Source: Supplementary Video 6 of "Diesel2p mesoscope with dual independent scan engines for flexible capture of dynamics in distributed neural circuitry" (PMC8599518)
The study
The authors build a large field-of-view two-photon microscope with two temporally multiplexed beams, each with its own scan engine and deformable mirror for focusing, and test it on neurons in the living mouse brain.

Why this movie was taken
It is one of several test experiments on flexible scanning. Neurons express the calcium sensor GCaMP6s (shown in grey, brighter when calcium rises); the transgenic line described expresses it in excitatory neurons. The mouse is awake and imaged through a cranial window. Four labelled panels: the two large ones are Pathway 1, Region 1 (upper) and Region 2 (lower), each 1500 x 1500 µm, 7.6 frames/s, 361 µm deep; the two small ones are Pathway 2, Region 3 (top left) and Region 4 (right), each 250 x 250 µm, 30 frames/s, 371 µm deep. Each pathway alternates between its two regions. Playback is 5x real time, with no clock. Scale bars 300 µm (large panels) and 50 µm (small panels). No stimulus is mentioned.

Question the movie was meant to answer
What neuronal calcium activity can be seen in each of four separate regions when each pathway is repositioned between two of them in one session?

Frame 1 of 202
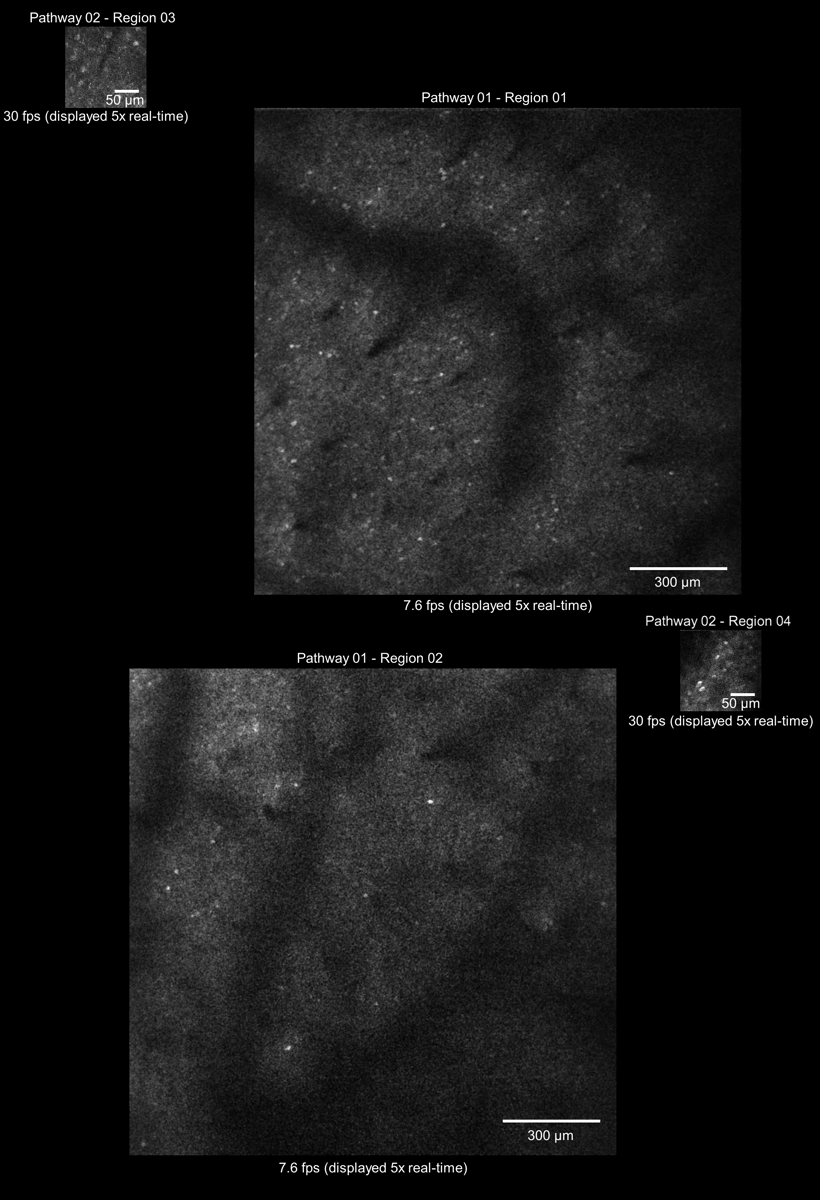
Excitatory neurons of the awake mouse cortex are being read out through their calcium. When such a cell fires, voltage-gated channels admit calcium, which binds GCaMP6s and brightens it. From other work, this sensor rises over roughly a hundred milliseconds or more and decays over about a second, so each flash smears together a burst of spikes. At 361-371 µm the focus probably lies in deep layer 2/3 or near layer 4, among cell bodies set in a haze of dendrites and axons. Blood vessels carry no sensor: the broad curved dark band in Region 1 is probably the shadow of a large surface vessel absorbing light, and the short dark streaks are probably smaller vessels nearer the focal plane.

At this moment bright somata are sparse, as expected if few neurons fire strongly at once. Region 1 has many scattered small ones, Region 2 only a handful, and Region 4 a small bright group; Region 3 shows dimmer somata around a dark vessel-like gap. Fewer bright cells in Region 2 could reflect less activity, weaker expression or poorer optical access. One frame cannot separate firing from high resting fluorescence; coming changes will. Because each pathway alternates between regions, the panels need not share one instant, so synchrony across them cannot be assumed.

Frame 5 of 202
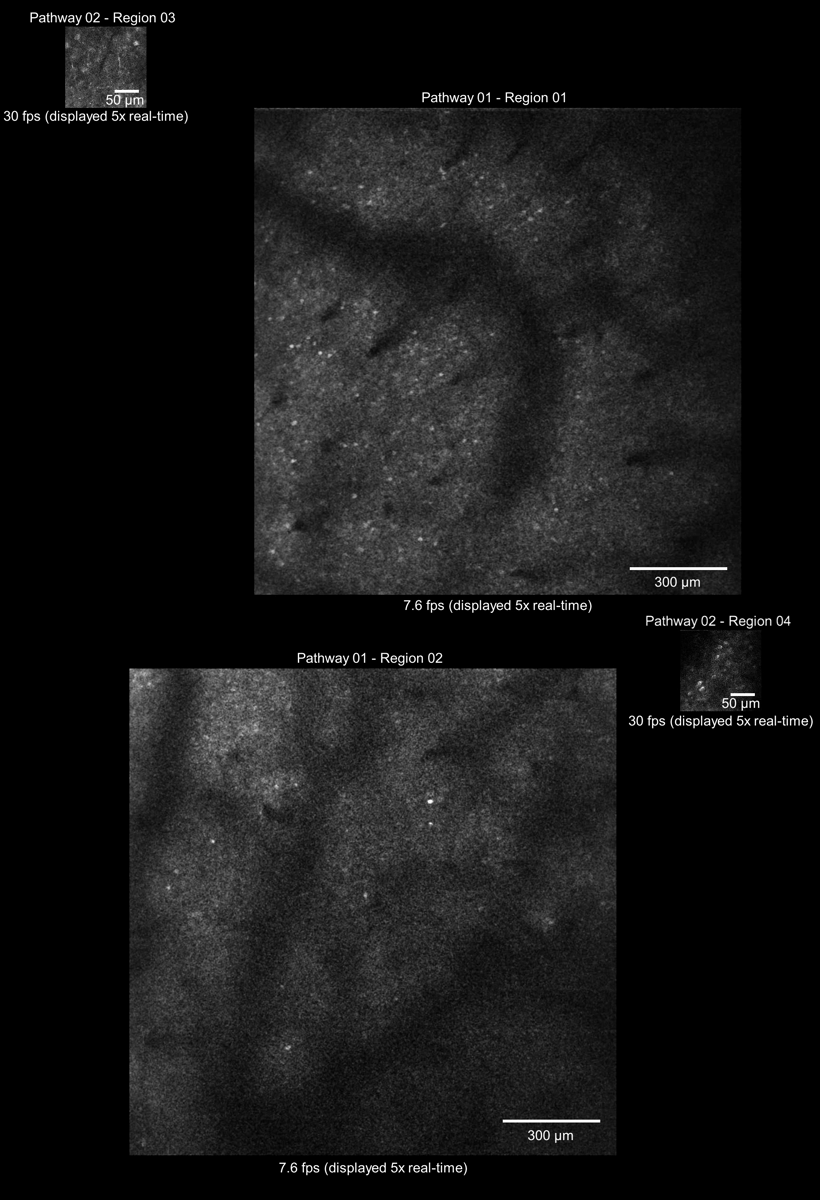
Individual excitatory neurons are now changing activity independently rather than as one wave. In Region 2, a second soma lights up about 65 µm from the brightest cell, which stays bright, while two neurons near the left edge and one lower in the field fade. The new flash probably reports a spike burst admitting calcium. The fading cells are probably clearing calcium through pumps and exchangers as GCaMP6s releases it.

Region 1 shows a similar turnover, with more somata gaining than losing signal left of the large vessel, while those below its end change little. In Region 4 the lower somata of the bright group weaken slightly and the haze around them falls by about a third, so calcium in the surrounding dendrites and axons is probably declining too, although less light reaching that region would look similar. In Region 3, a cell at the upper edge beside the top of the vessel-like gap loses its signal.

The vessel shadows stay put and keep their contrast, so there is no sign that the tissue moved. Opposite changes within one field also make firing the likelier cause for the stronger ones.

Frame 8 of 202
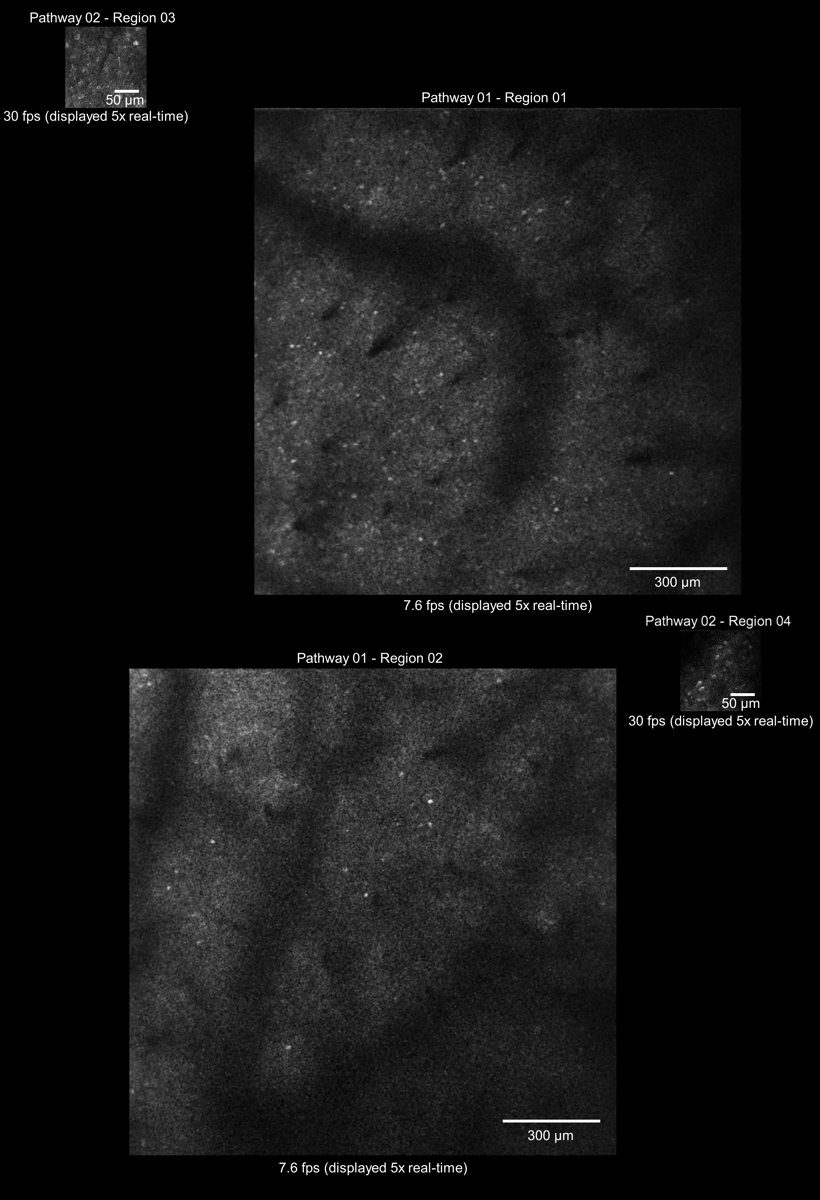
Different neurons are now taking over the calcium signal in Region 2. The pair of somata just above the small curved vessel fades, while a cell up and to the left of the brightest neuron brightens and stays up, and another appears above the mid-field soma. The fading pair is probably clearing calcium after earlier spikes, and the newcomers probably began firing. The vessel beside the fading pair keeps its contrast, so calcium clearance explains the loss better than a change of depth. The brightest neuron and its partner below persist, which fits repeated firing, slow GCaMP6s decay or, for the brightest cell, high resting fluorescence.

In Region 1 the haze dims by several percent while few individual somata change. Region 2's haze dims by a similar amount at the same time. The two regions share one beam path, so this could be a shared fall in neurite activity or a change in the light delivered or collected. Region 4's bright group also weakens further along with its haze, more consistent with decaying calcium than constant brightness, while Region 3 on the same path hardly dims.

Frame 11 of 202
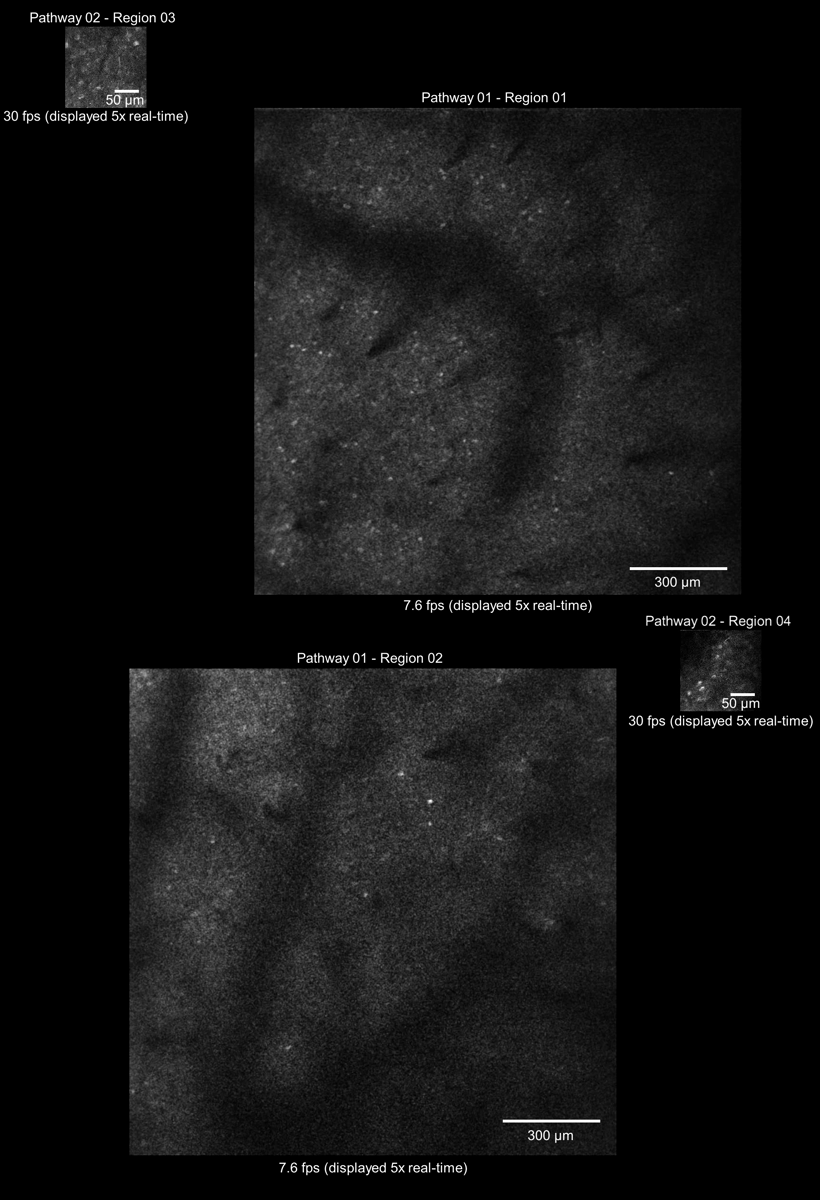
Some excitatory neurons in Region 4 have probably begun a new round of firing. Somata in the lower part of its bright group, which had been fading, brighten again by the middle of the interval and stay bright. A fall and then a recovery fits calcium being cleared and then readmitted by new spikes better than fixed high expression. The group's upper cells change less, so a whole-field change in light is a poor explanation, though a small focal shift remains possible.

In Region 2, the neuron up and to the left of the brightest cell stays elevated, probably through continued firing or slow GCaMP6s decay. The newcomer above the mid-field soma has faded, as have two cells near the left edge, so their signals look transient. In Region 1, the bright soma below the end of the large vessel dims while the pair at the far left stays bright. These neighbours therefore still follow separate time courses, with no sign of a spreading wave.

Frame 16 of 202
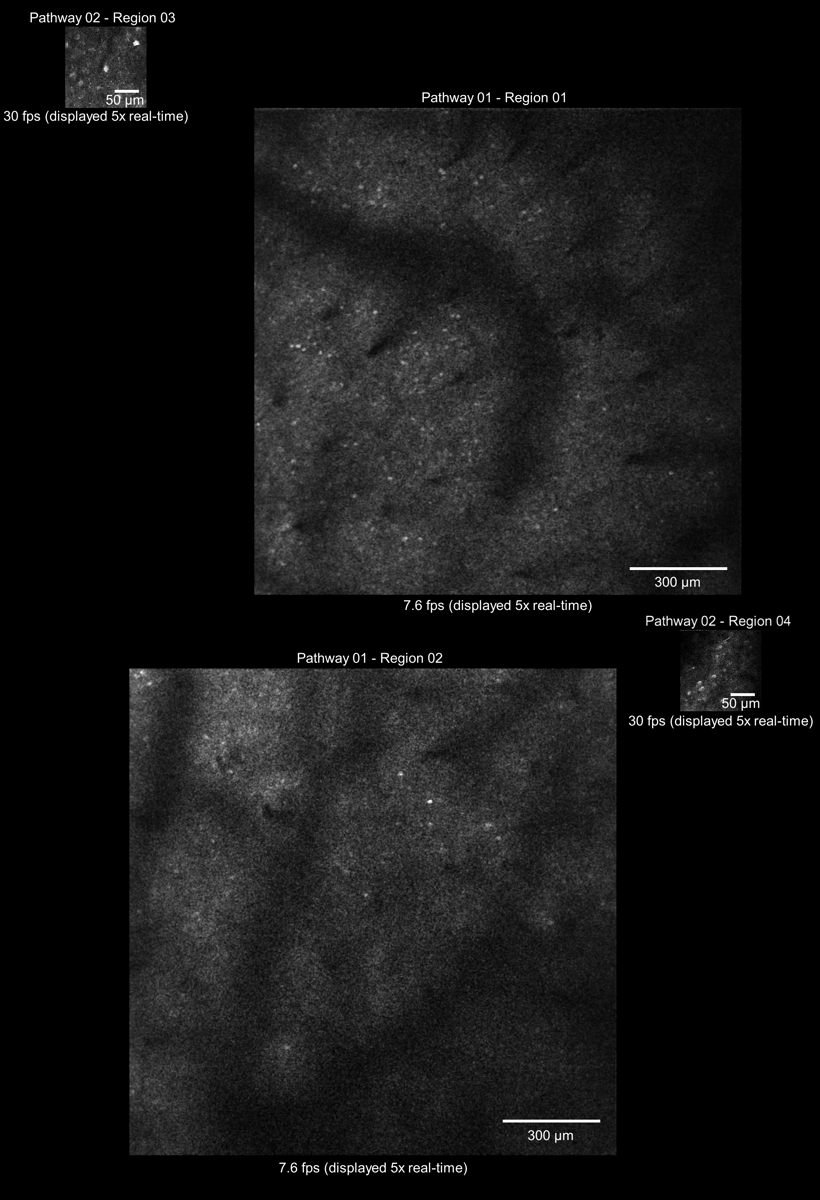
Two excitatory neurons in Region 3 have probably just fired strong spike bursts, the clearest calcium transients so far. The cell near the upper right edge lights up first, by the middle of the interval. The second, about 125 µm away beside the lower end of the dark vessel-like gap, follows two frames later, while the first stays bright. Most of their neighbours change far less, so added light or whole-field movement is a poor explanation. The staggered onset may reflect separate inputs; it does not show that one cell drove the other. The steep rise and sustained brightness fit rapid calcium entry followed by slow release from GCaMP6s.

A neuron low in Region 1 also begins a steep rise at the end, probably another burst. In Region 4, the lower somata that had recovered dim again slightly, probably as calcium clears after their renewed firing. In Region 2, a faint pair emerges to the right of the brightest cell while the mid-field soma changes little. These faint gains are close to the noise, so firing there is only probable. The brightest cell persists, leaving repeated firing and high resting fluorescence unresolved.

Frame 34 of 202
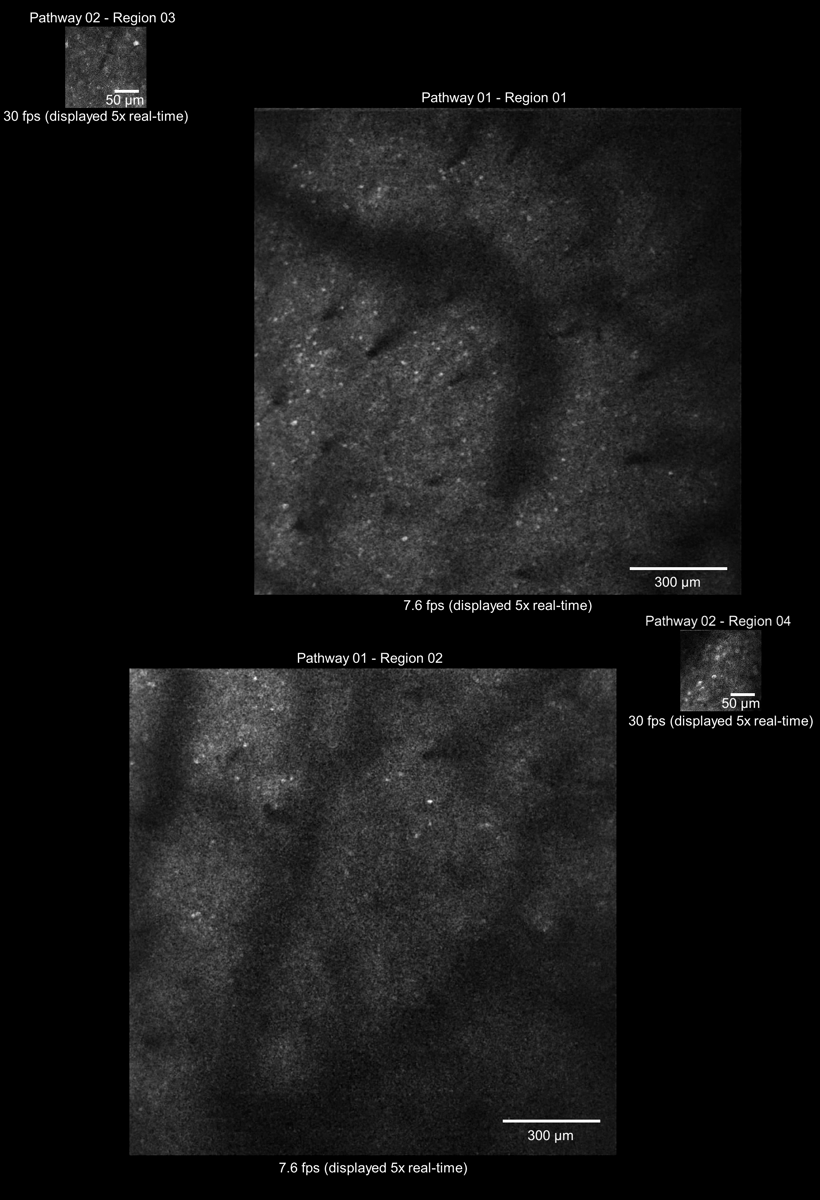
Region 3's two active neurons are now parting ways. The cell beside the vessel-like gap stays bright early on, then falls to near its neighbours' level by the later part of the interval, as expected when spiking stops and calcium is cleared. The upper-right cell declines by about a third but remains bright throughout, so it has probably kept firing.

Elsewhere, activity appears to be recruiting more excitatory neurons. In Region 4, many somata and the haze between them brighten late, which fits shared input driving both cell bodies and neurites. In Region 1, roughly twice as many somata gain signal as lose it left of the large vessel, and one below its end comes up. In other awake-mouse recordings, arousal or movement is accompanied by coordinated changes in cortical activity (PMC10238096), but behaviour is not shown here.

In Region 2, a soma just above the small curved vessel and a pair toward the left edge light up midway, before several upper-left cells, while the neuron up and to the left of the brightest cell fades. These are large single-cell gains beside vessels whose contrast does not change, so calcium entry explains them better than movement. In Region 4, a small focal shift could still mimic some of the weaker brightening.

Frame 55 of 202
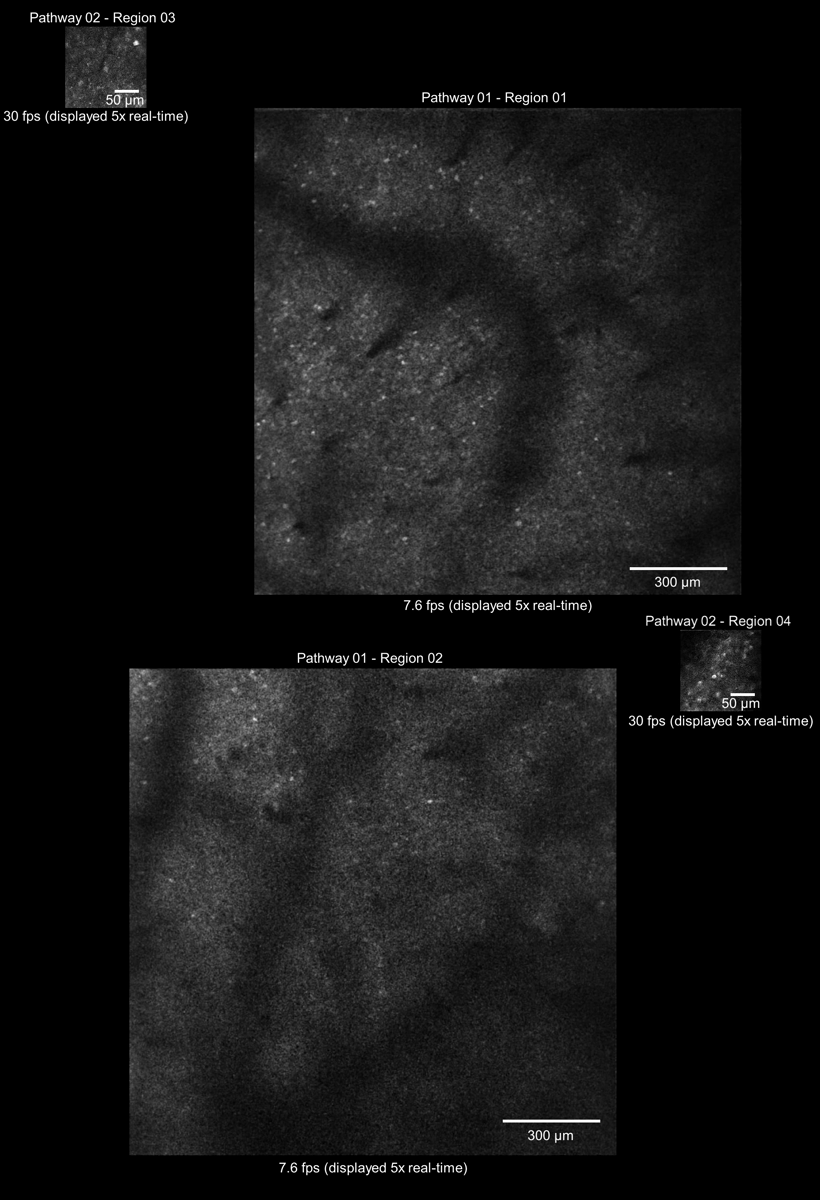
The broad rise in Region 4 is giving way to stronger firing by a few neurons. Its haze falls by about a third and many somata dim, but one central neuron climbs well above its earlier level by mid-interval and stays there, and an upper neuron flares near mid-interval and then decays. Opposite changes side by side fit new calcium entry in some cells as shared input falls, and do not fit a uniform loss of light. In Region 1, gains and losses are balanced: one soma below the end of the large vessel stays bright while its neighbours there fade, and many to the vessel's left remain visible.

In Region 2, the pair toward the left edge loses part of its signal early, probably as calcium is cleared. A soma above the small curved vessel flares again midway, then weakens, consistent with a burst, and a neuron in the upper-left area lights up steeply at the end. The brightest neuron loses about two-fifths of its signal by the last quarter and then levels off. High resting fluorescence alone would not fall like this, so its firing has probably slackened.

Region 3's upper-right neuron recovers and stays bright throughout. This outlasts one typical GCaMP6s decay, so repeated firing is likely.

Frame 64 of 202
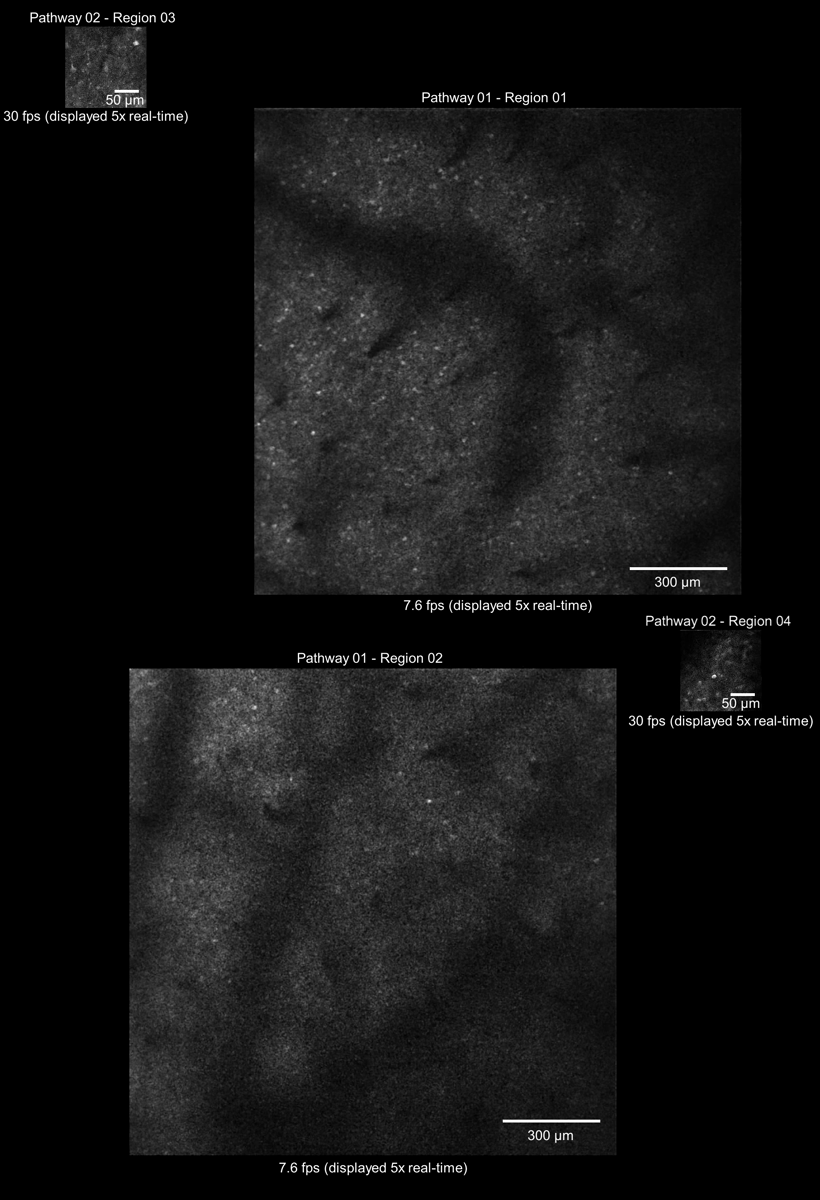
Activity is still subsiding in Region 4, while in the large regions neurons are exchanging places. In Region 4 the haze sinks further, but the central neuron holds its high signal, so it has probably kept firing. In Region 1, about as many somata gain signal as lose it, and one at the far left edge stays bright, so its neurons are turning over rather than falling silent. The haze in Regions 1 and 2 dims together by several percent; this could be a shared drop in neurite activity or a change in their common beam path.

Region 2's brightest neuron holds a steady signal, still well below its level early in the movie. In the upper-left area, the neuron that lit up last fades over about two seconds while a neighbour roughly 40 µm away climbs. The first is probably clearing calcium after a single bout, and the second has probably begun its own.

Region 3's upper-right neuron still stands out but dims by about a fifth, so its firing may be slackening, while its neighbours show no comparable transient.

